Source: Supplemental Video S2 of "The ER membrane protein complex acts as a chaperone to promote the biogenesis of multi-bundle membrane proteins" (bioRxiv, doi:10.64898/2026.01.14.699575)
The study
The authors study the ER membrane protein complex (EMC) and the making of voltage-gated calcium channels in human cells. They raised nanobodies that bind the EMC and expressed them inside cells, including heart muscle cells differentiated from human induced pluripotent stem cells (iPSCs).

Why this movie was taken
It shows the cultures given anti-EMC nanobody G9; companion movies show an anti-MBP control nanobody and another anti-EMC nanobody, C10. Differentiating cells were transduced with lentivirus on day 5 and filmed live by confocal microscopy around days 9-10. Blue is cytosolic BFP, made from the same vector as the nanobody, so it marks transduced cells. Green is the calcium indicator GCaMP6f, brighter when calcium rises, as it does with contraction. Single panel, 319 frames; scale bar 100 µm. The frame interval is not stated and no clock is printed.

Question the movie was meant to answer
What are the calcium dynamics and beating activity of cardiomyocytes expressing this nanobody?

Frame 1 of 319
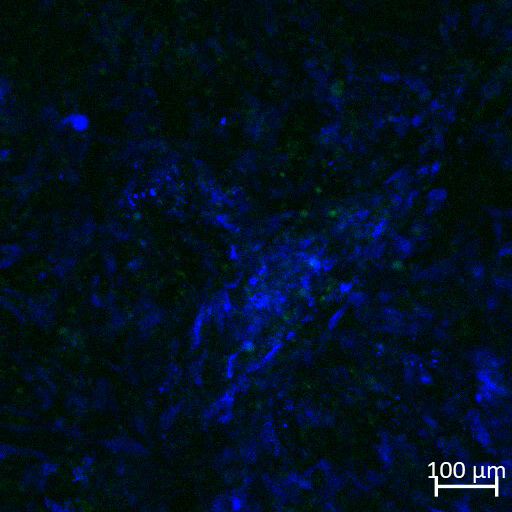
This is a sheet of cardiomyocytes differentiating from human iPSCs, at an age when such cultures typically start to beat. In a working cell, depolarisation opens voltage-gated calcium channels, mainly the L-type CaV1.2; the entering calcium, joined by release from the sarcoplasmic reticulum as that store matures, engages the myofilaments, and pumps and exchangers then clear it. Gap junctions pass the depolarisation on, so neighbours fire together. The channel's pore-forming subunit is made at the ER, where other work shows the EMC holding it with its β subunit during assembly. Nanobody G9 binds the EMC, so the movie asks whether cells carrying it still produce calcium transients and contract; G9 could hinder channel supply, or bind without consequence.

At this moment the sheet is at low calcium: GCaMP6f is barely above background, apart from scattered, faint, mostly rounded cells. BFP shows that transduction reached much of the culture, though unevenly, with the strongest expression in elongated, roughly aligned cells around a dense central cluster, probably cardiomyocytes, although no lineage marker confirms this. One frame cannot separate the quiet interval between beats from a silent sheet, or dim resting calcium from weak GCaMP6f expression; a synchronous rise would settle it.

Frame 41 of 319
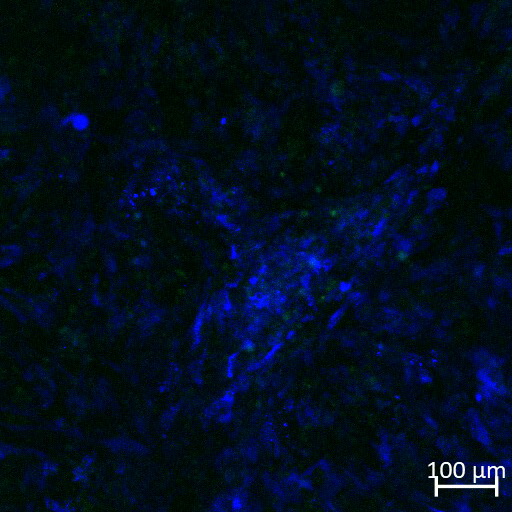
The central cluster shows no coordinated transient or beat, but one cell at the edge of the field, far from the cluster, is firing repeatedly. Its GCaMP6f flashes about eleven times, nearly always for a single frame, at irregular gaps of two to seven frames. So brief and repeated a rise is what a spontaneously active excitable cell would produce, so this is probably a lone cardiomyocyte, although no lineage marker confirms it. Its BFP is among the weakest in the field, so it may carry little or no G9. None of the neighbours in view fires with it.

A few other cells raise calcium slowly, over roughly five to fifteen frames, including one in the cluster's aligned arm and one at the cluster's opposite end (frames 13–34). These slow, isolated rises look more like store release than action potentials. The elongated BFP-positive cells keep their positions and lengths, so the myofilaments show no sign of pulling.

One rounded cell beside the cluster drifts about 17 µm one way without recoil, so it is probably loosely attached or migrating rather than tugged by a contraction.

Too little CaV1.2 at the surface under G9 would fit a quiet cluster, as would immaturity, few cardiomyocytes or absent pacemaking.

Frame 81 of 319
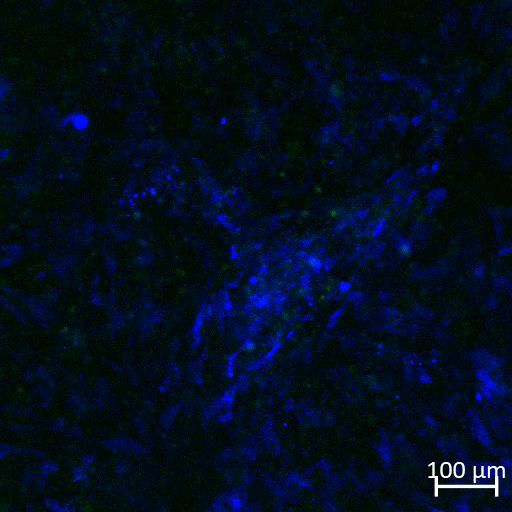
The central cluster remains unexcited while the weakly BFP-positive cell at the field's edge keeps firing, with about eight more one-frame flashes. Its rhythm stays irregular and recruits no visible neighbour, so it behaves as an isolated excitable cell rather than the pacemaker of a coupled sheet.

Elsewhere calcium rises slowly and in small groups. Several cells in one corner of the field brighten in an overlapping series, strongest around frames 60–70, each for several frames or longer, and towards frame 79 cells beside and beyond the tip of the cluster's aligned arm follow. A cell by the other end of the cluster rises alone around frame 48. Overlapping but unequal timing suggests a slow signal shared locally, perhaps store release passed by messenger or released ATP, rather than a depolarisation, which would recruit coupled cells almost at once.

The aligned BFP-positive cells hold their length and spacing, so there is no sign of working myofilaments. The drifting rounded cell moves about another 10 µm, still without recoil.

The indicator therefore reports both fast and slow rises in this culture, so a blind sensor does not explain the silence of the sheet as a whole. Weak indicator in the cluster's own cells remains possible, as do reduced channel supply under G9, immaturity or few cardiomyocytes.

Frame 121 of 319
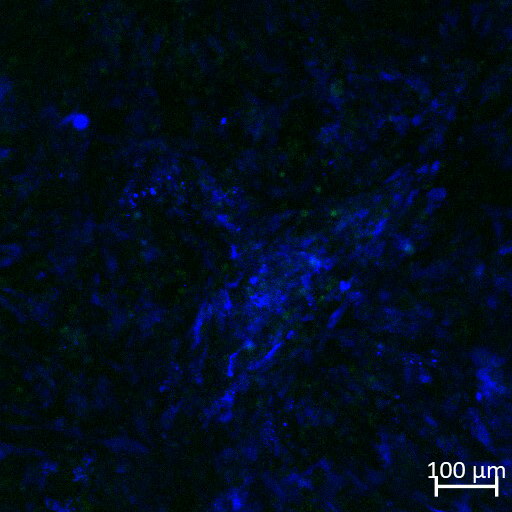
The central cluster still shows no coordinated transient, and its elongated BFP-positive cells keep their length and spacing. Any change in GCaMP6f there stays close to the noise and does not amount to a shared calcium rise.

The edge cell far from the cluster continues to fire, about nine times in this interval, again in flashes of one or at most two frames that return to baseline between them. The repetition makes excitation a better explanation than one-off store release. It fires alone: no neighbour in view brightens in step, so either it lacks coupling or the cells around it cannot be excited.

Slow rises also occur at another border of the field, in two nearby cells around frames 82–88 and in a third around frames 108–115. Each lasts several frames, and none reaches the cluster.

The loosely attached cell moves only about 7 µm without recoil. One active cell in an otherwise unexcited sheet is compatible with G9 limiting CaV1.2 supply in cells that express it strongly, but one weakly BFP-positive cell cannot establish that.

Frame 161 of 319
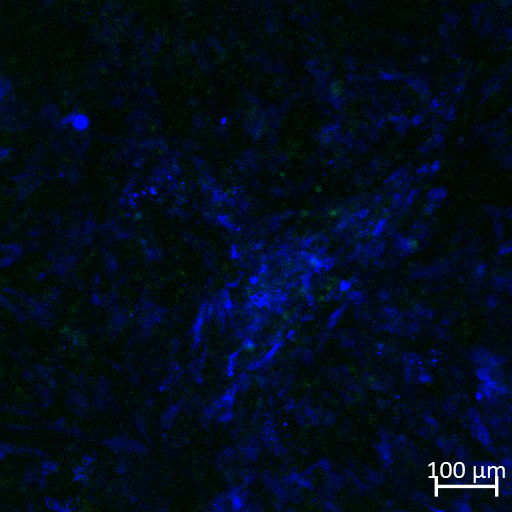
A slow calcium signal now passes from cell to cell away from the cluster. Around frame 127, GCaMP6f begins to rise in a broad, flat-looking cell touching the bright rounded BFP-positive cell; it peaks near frame 131, and cells progressively farther away brighten over the next fifteen or so frames, some more than 100 µm off. The first cell is dim again by about frame 138 while others are still rising.

This outward order and slowness suggest an intercellular calcium wave, probably store release relayed by a diffusible messenger through gap junctions or by released ATP, perhaps in non-cardiomyocytes. Depolarisation through coupled cardiomyocytes would be expected to cross such a distance faster. The rounded cell may be dying and could have provoked its neighbour, though nothing here shows that.

The edge cell keeps its own fast rhythm, with about nine more flashes and a pause between about frames 143 and 158; two other border sites rise slowly.

The cluster joins in none of this: its GCaMP6f stays flat and its elongated BFP-positive cells neither shorten nor pull. The loosely attached cell drifts about 10 µm more. Calcium stores and intercellular relay thus appear to work in part of this culture, while cardiac excitation of the sheet is missing.

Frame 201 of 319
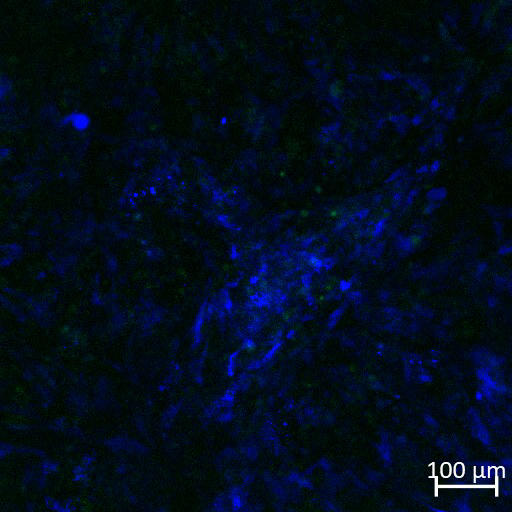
A slow calcium wave spreads through cells just outside the cluster, and the bright spot at the cluster's border is one of its late participants. GCaMP6f rises first in a small group about 70 µm from that border, around frame 185. Activity then expands at roughly 20 µm per frame, so that by about frame 191 a patch of many cells some 100 µm in radius has brightened. The border cell joins at about frame 192, shines most strongly of all, and is dim again by about frame 198; the rest of the patch fades with it.

Ordered recruitment over several frames fits an intercellular wave, likely store release relayed through gap junctions or by released ATP, better than separate chance events. It differs from the one-frame flashes of the edge cell, which fires about five more times. A separate group in a corner of the field also rises from about frame 193.

The wave stops at the cluster. The dense, BFP-rich centre shows no matching rise, and the aligned cells beside the border spot do not shorten, so this is not a heartbeat. Because intercellular calcium signalling is preserved right beside the cluster, generalised loss of calcium handling is an unlikely reason for the missing beat. Impaired CaV1.2 supply under G9 would fit, as would immaturity or few cardiomyocytes.

The loosely attached cell drifts about 6 µm.

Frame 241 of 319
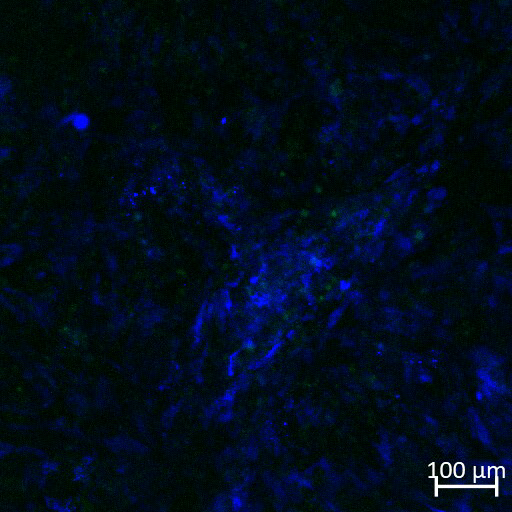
Single cells within the cluster raise calcium, but the cluster does not fire together. One elongated cell in the aligned arm, in a BFP-positive region, brightens in GCaMP6f around frame 205, stays up with a second peak near frame 220, and fades by about frame 227. Another at the opposite end of the cluster, also where BFP is strong, rises at about frames 231–241. Neither recruits the cells aligned with it, and those cells hold their length and spacing, so these slow rises are not propagated beats and do not visibly engage the myofilaments. Store release in individual cells is the likelier source.

Because both lie where BFP is strong, cells carrying the vector probably can raise calcium and report it, which weakens poor indicator expression as an explanation for the silent cluster.

The edge cell fires about five or six times, less often than early in the movie, and stays isolated. The corner group that brightened earlier fades by about frame 210, and the border cell does not visibly rise again. The loosely attached cell moves roughly another 10 µm without recoil.

Slow, non-spreading rises in a sheet that does not beat still fit reduced CaV1.2 supply under G9 with local stores spared; absent pacemaking, immaturity or few cardiomyocytes would look alike.

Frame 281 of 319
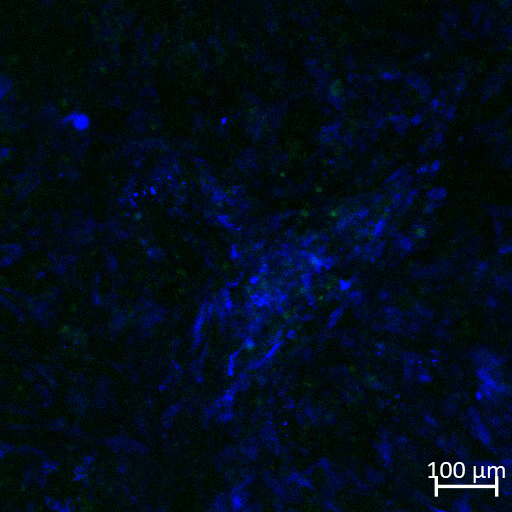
The central cluster remains unexcited. GCaMP6f shows no shared rise among its aligned BFP-positive cells, and they keep their length and spacing, so neither a propagated depolarisation nor myofilament shortening is evident.

Calcium activity continues elsewhere and stays local. A short strand of BFP-positive cells below the cluster brightens over about frames 245–256, the rise moving along the strand as it fades; a small group near another border of the field follows at about frames 261–268, and a few sites at the very edge rise for several frames or more. These slow rises last long enough, and travel little enough, to be store release in one or a few cells rather than electrical excitation.

The edge cell still flashes for a frame at a time, about five times here, so fast excitation persists in at least one weakly BFP-positive cell. No neighbour in view follows it. The loosely attached cell shifts by about 6 µm, again without recoil.

The steady state adds to the case against regular, sheet-wide beating. Reduced CaV1.2 supply under G9 remains a plausible cause, but this culture alone cannot separate it from immaturity or few cardiomyocytes.

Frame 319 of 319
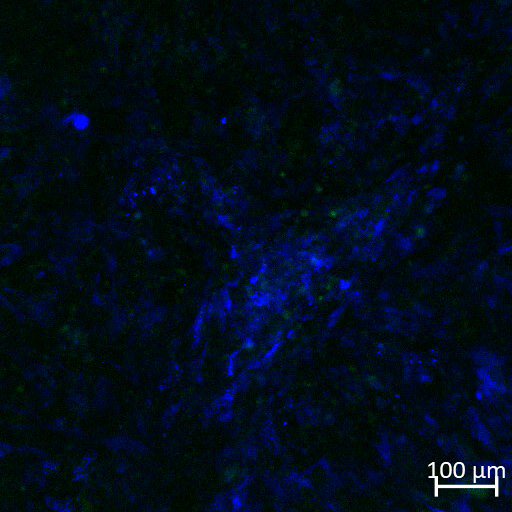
The sheet ends the movie without beating as a whole, while single cells and small groups still raise calcium. The elongated arm cell that rose earlier brightens again at about frames 290–307, without its aligned neighbours. A group at one corner of the field brightens from about frame 296 and is still raised at the end, and in the last few frames new rises begin beyond the tip of the aligned arm and below the cluster; whether these fade cannot be seen. The edge cell flashes about five more times, still alone. The loosely attached cell has almost stopped.

Across the whole movie the G9 culture therefore shows three things: one isolated, weakly BFP-positive cell with fast repetitive transients, slow local rises that sometimes pass between neighbours, and no coordinated transient or visible contraction of the cluster. The companion anti-MBP culture looks quite different: large areas flash together repeatedly, usually for one frame, and the tissue visibly shifts with each flash. The C10 culture is as quiet as this one. That contrast makes an effect of EMC binding likelier than chance failure of the culture, and too little surface CaV1.2 would explain it. The movie measures neither channels nor cell identity, so fewer or less mature cardiomyocytes under G9 remain possible.

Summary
In working cardiomyocytes, CaV1.2 admits calcium when the membrane depolarises, sarcoplasmic reticulum release adds to it, myofilaments shorten, and gap junctions recruit neighbours; in iPSC-derived cells, nifedipine, an L-type channel blocker, abolishes these transients (PMC3069979). The EMC holds CaV1.2 with its β subunit during assembly (PMC12186537), so an EMC-binding nanobody could reduce channel supply.

Here, BFP shows uneven transduction, strongest in aligned, elongated cells around a central cluster. From frame 1 to 319 that cluster never fires together, and its cells neither shorten nor tug on one another. The culture is not silent, though. One weakly BFP-positive cell at the field's edge flashes about 55–60 times, nearly always for a single frame, and roughly half as often in the second half as in the first. Other cells rise slowly, over about five to twenty-five frames, singly or in groups. Two of these rises spread: outward from a cell beside the bright rounded BFP-positive cell (frames 127–146), and through a patch about 100 µm in radius beside the cluster, reaching a border cell last (frames 185–198). One rounded cell drifts about 65 µm without recoil. Overall dimming, seen in all three cultures, is probably bleaching. The frame interval is unknown.

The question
The movie answers it largely: the G9 culture shows no coordinated calcium transient and no visible beating in any of the 319 frames. Calcium rose appreciably at some moment in about 3% of the field, never in more than about 0.4% at once. In the anti-MBP culture the same measure gives about 35% and 18%, with repeated synchronous flashes and tissue movement of up to about 5 µm; in C10 it gives about 1% and 0.4%. G9 therefore goes with loss of cardiac excitation and contraction, while slow intercellular calcium signalling persists. A single transient in a G9 culture occurs at the same one-frame scale as the control's, in the edge cell only.

The cause is not shown. Too little surface CaV1.2 through impaired EMC function fits best with the quiet of both anti-EMC cultures, but the EMC has other clients, and fewer or less mature cardiomyocytes, or one unrepresentative field per condition, are not excluded. A cardiomyocyte marker and channel measurements are needed.

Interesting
1. One cell with very weak BFP keeps firing like a control cardiomyocyte while the BFP-rich cluster is quiet. It may have escaped G9, which would make it an internal control. Its activity is certain; its identity and freedom from G9 are guesses, since it is a single cell cut by the image border. Tests: score many cells for firing against BFP, then stain for troponin T and the nanobody.

2. Slow calcium waves cross tens to about a hundred micrometres, one stopping at the cluster's border. Store release relayed by gap junctions or ATP, perhaps in non-cardiomyocytes, would explain signalling that survives without CaV1.2. The spread is well supported; the mechanism is not tested. Tests: IP3-receptor block, apyrase, gap-junction block and nifedipine, each with fast imaging.

3. Several small GCaMP6f spots near the cluster stay steadily bright throughout, some with strong BFP and some without. They could be dying cells with sustained high calcium, autofluorescent material, or cells with more indicator. The persistence is certain, its meaning is not. Bright BFP puncta also lie beside the cluster, but they are about as frequent for the amount of BFP in the anti-MBP and C10 cultures, so they do not point to toxicity specific to G9. Tests: ionophore followed by calcium chelation, a viability dye, and unlabelled controls.

